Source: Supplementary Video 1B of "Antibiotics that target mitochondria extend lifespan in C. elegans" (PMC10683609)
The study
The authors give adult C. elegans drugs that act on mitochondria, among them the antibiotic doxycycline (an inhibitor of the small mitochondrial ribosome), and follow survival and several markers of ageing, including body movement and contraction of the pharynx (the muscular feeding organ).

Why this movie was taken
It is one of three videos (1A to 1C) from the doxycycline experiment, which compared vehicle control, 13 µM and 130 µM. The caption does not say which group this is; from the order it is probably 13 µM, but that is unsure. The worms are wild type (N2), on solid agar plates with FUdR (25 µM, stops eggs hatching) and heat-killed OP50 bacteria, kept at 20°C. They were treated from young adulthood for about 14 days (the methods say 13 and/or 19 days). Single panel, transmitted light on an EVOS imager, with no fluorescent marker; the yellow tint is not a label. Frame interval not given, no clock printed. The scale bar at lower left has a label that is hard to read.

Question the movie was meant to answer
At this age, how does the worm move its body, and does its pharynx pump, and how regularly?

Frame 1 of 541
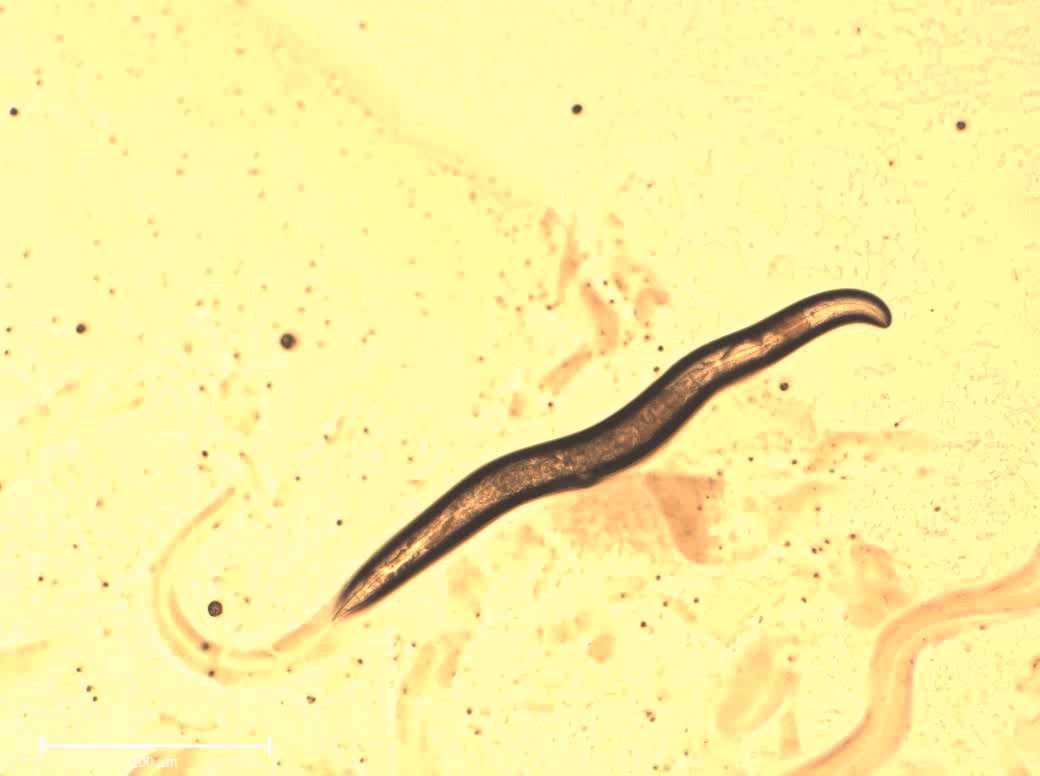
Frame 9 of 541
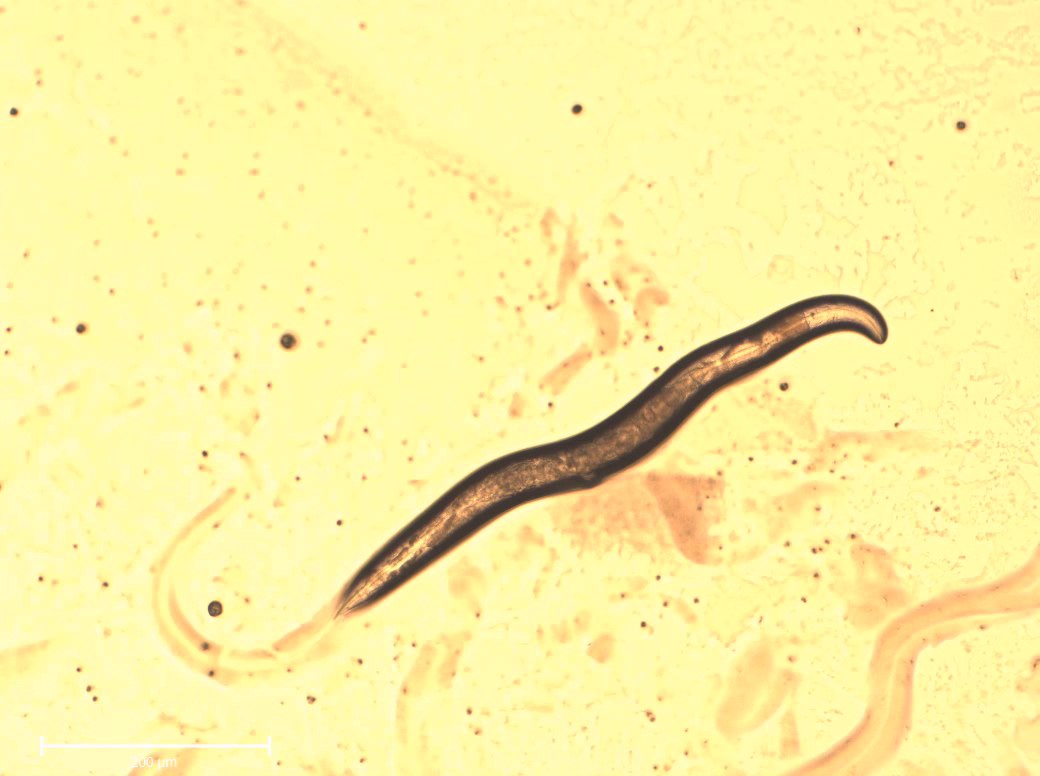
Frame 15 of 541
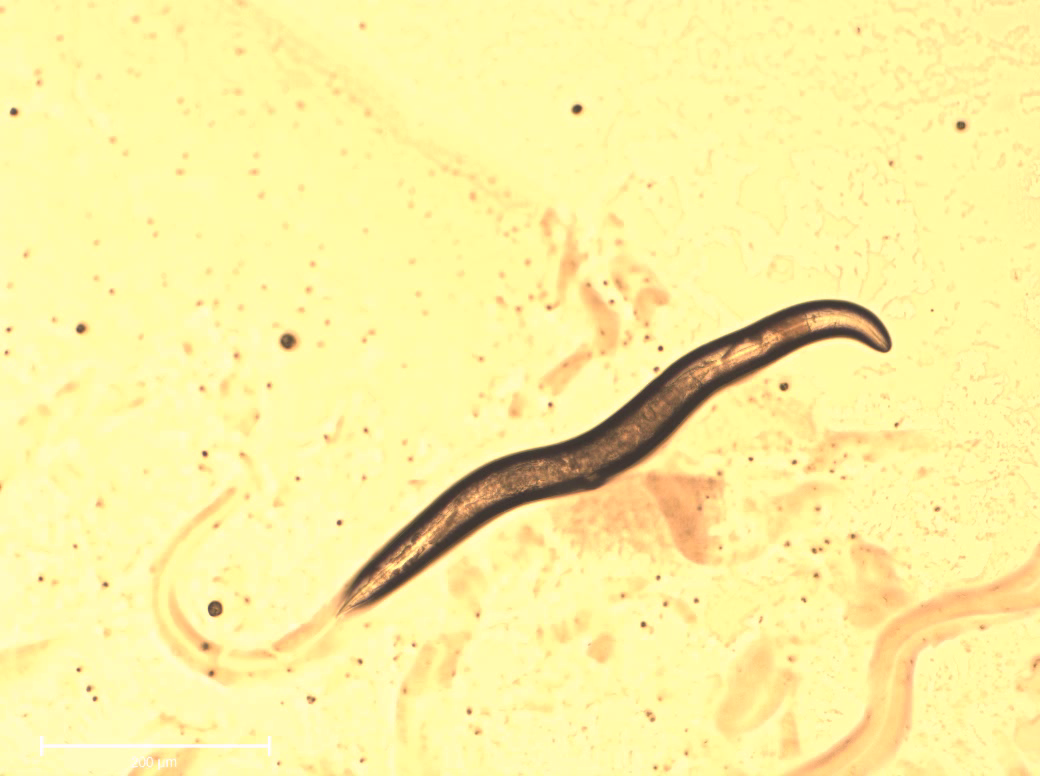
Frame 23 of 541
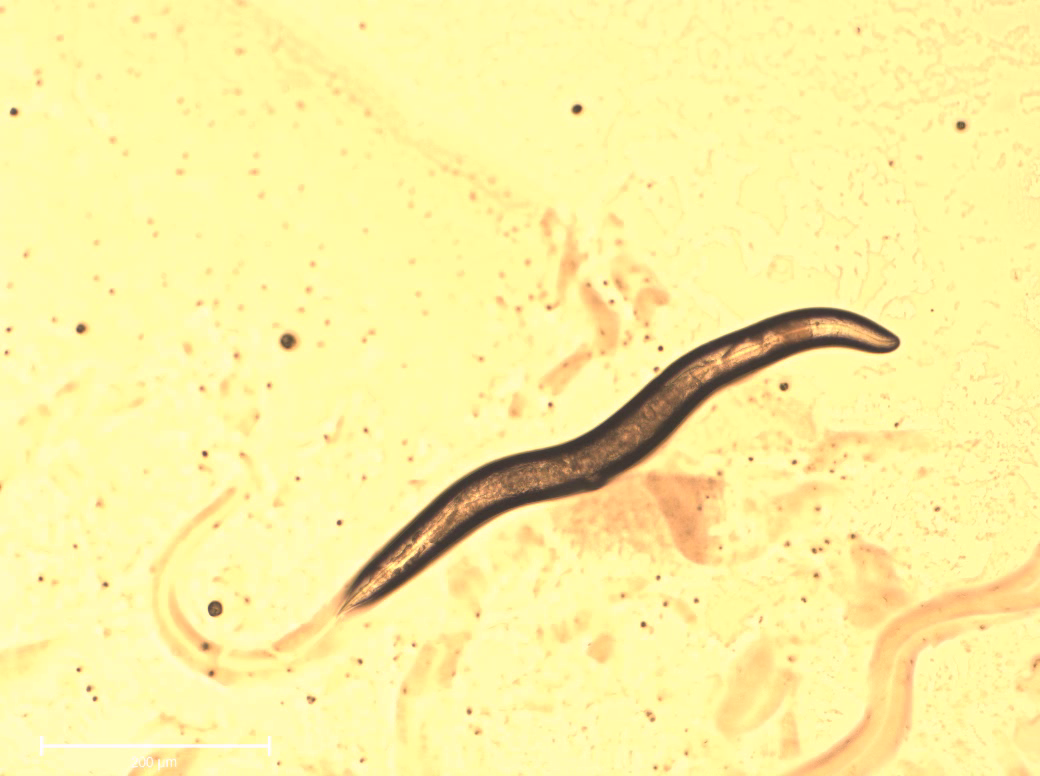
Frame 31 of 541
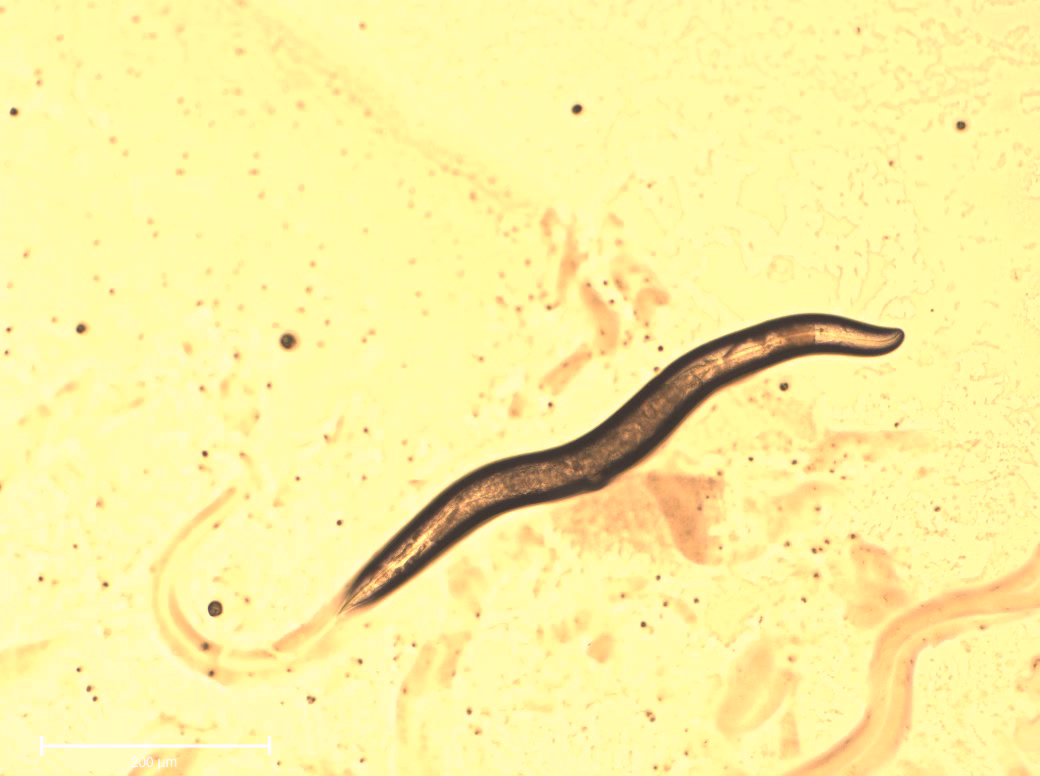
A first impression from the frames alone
The trunk starts sliding before the deep head bend leaves the head, and thrust ends while the later wave still travels. Seen: in the first episode the trunk and tail tip begin to advance near frame 6, while the ventral head bend is still deepening (deepest near frame 8). In the second they advance before frame 177 and clearly by 183, while the dorsal curl is still building. The advance stops near frame 229, yet the dorsal crest keeps moving tailward into the neck until about frame 257. Established: stretch-sensitive coupling between motor neurons is proposed to pass bends tailward (PMC6010301), so simple relay predicts that thrust follows the bend. Inference: a brief forward-locomotion command may drive both the deep head bend and the trunk, with the neck wave as a partly separate consequence. Earlier neck bends, including those before filming, could still supply some thrust. There are only two episodes.

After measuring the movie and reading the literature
Old worm's trunk glides as one unit
In three of three old worms measured, the trunk slides forward only while its own bends change; the reported timing against the head bend is real in places, but across all glides it is no more common than chance would allow.

The key caveat comes first. The reported order, trunk before the head bend is finished and thrust over before the neck wave is, can be seen, but it is not shown to be more than coincidence. Over nine forward pulses in three worms, six start while the head bend is deepening, one partly and two do not; six of eight stop while the neck bend is still growing. A swinging head is deepening a bend about half the time, so neither count beats chance. The decisive tests, imaging command neurons or silencing head muscle, cannot be run on these files.

What was seen in this movie: tracking is sound, with no drift and under 0.1 px of false motion in a motionless worm. The worm advances in four pulses of 7.9, 4.9, 7.7 and 8.2 px, in two pairs. Pulse 1 starts near frame 5 with the head bend deepest at 8, but that bend was already 65 degrees in frame 1. Pulse 3 is fully filmed: the head bend begins near 149, is half grown 60-100 px behind the tip by 175, and the trunk starts at 177, before the head bend peaks at 182. So the trunk does start early, yet head and neck lead it. Pulse 4 starts while the head is unbending. After thrust ends, by 229, the neck bend grows from 18 to 21 degrees, and its centre moves tailward until about 255.

The result that repeats is plainer. In three of three worms forward speed follows trunk bending (r=0.92, 0.95, 0.96) and not head bending (r=0.03, -0.37, 0.00) (order 1B, 1C, 1A). The head can swing 41-45 degrees with almost no advance. A link with neck bending seen here (0.54) is absent in 1C (-0.07). The tail travels further than the front trunk in two of four pulses only.

This is ordinary crawling in short bouts, with head casts between. A body sliding in its groove must move its bends tailward, so the trunk correlation gives no cause. A shared command, relay on existing bends, passive transmission and coincidence all remain open.

Video 1C repeats the timing in three of three pulses; 1A repeats the start once in two and the stop not at all. Each drug group is one unlabelled worm, so nothing is claimed about drug or age.

The source figures and passages read do not measure this. The nearest paper opened already separates head casts from bends that reach the tail. What is left is a modest new instance.

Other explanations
1. Tailward relay from the head bend. FOR: pulse 3 sequence, head f149, 60-100 px half by f173-175, thrust f177; neck swing leads by about 8 frames. AGAINST: comparable head bends that do not relay; pulse 4 and 1A pulse C start while the head is unbending. Relay on bends already in the trunk also predicts simultaneous motion, so not refuted. About 40%.
2. Coincidence: head swings and bouts are independent, and the start falls in a deepening phase about half the time. FOR: 6 of 9, p about 0.25. AGAINST: 1C is 3 of 3, and the deepest bends in 1B (75 and 73 deg) accompany its two fastest pulses. Not excluded; about 40%, overlapping the best explanation.
3. Passive transmission in a nearly inextensible body. FOR: near-zero lag along the trunk. AGAINST: unequal advance of tail and front in 1B pulses 1 and 3. About 50% as a contributor.
4. Only deep bends engage the trunk. AGAINST: pulse 2 goes with a 41 deg dorsal bend, a size seen without thrust. About 15%.
5. Defecation contraction. AGAINST: no relaxation back; shortening under 1%. Under 5%.
6. Drift, compression or tracking artefact. Excluded.

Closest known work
Nearest: PMC7014571 (passages opened). Forward movement is made of bends that reach the tail and head casts that end before mid-body; slow forward/reverse states control independent SMD and B-type oscillators. Same: head-only bends against trunk-engaging bouts. Left as new: only that old worms in this experiment show it as rare short bouts, in three worms, without neural data.
PMC5780042 (passages opened): several independent rhythm units along the body; head and tail can differ in frequency. Differs: optogenetics and lesions, not natural starts and stops.
PMC3604732 (passages opened): head movement more irregular with senescence. Differs: measured during sustained forward movement.
PMC6010301 (passages opened): SMD stretch sensing in head steering; cites the B-neuron relay from Wen et al. 2012 rather than showing it.
PMC8560089: search listing only, not opened.

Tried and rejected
First patches landed on background, redone on the midline. First head centreline jumped at f8-9 and f182, replaced by contour tip tracking; its first 20 px and a false band near 150-165 px were excluded. Two episodes became four pulses. The 1B neck-band link to thrust was kept in the first draft but does not repeat in 1C. The claim that 1A repeats the late neck wave was withdrawn. 'The rear pushes' was narrowed to 2 of 4 pulses. The middle patch in 2C failed.

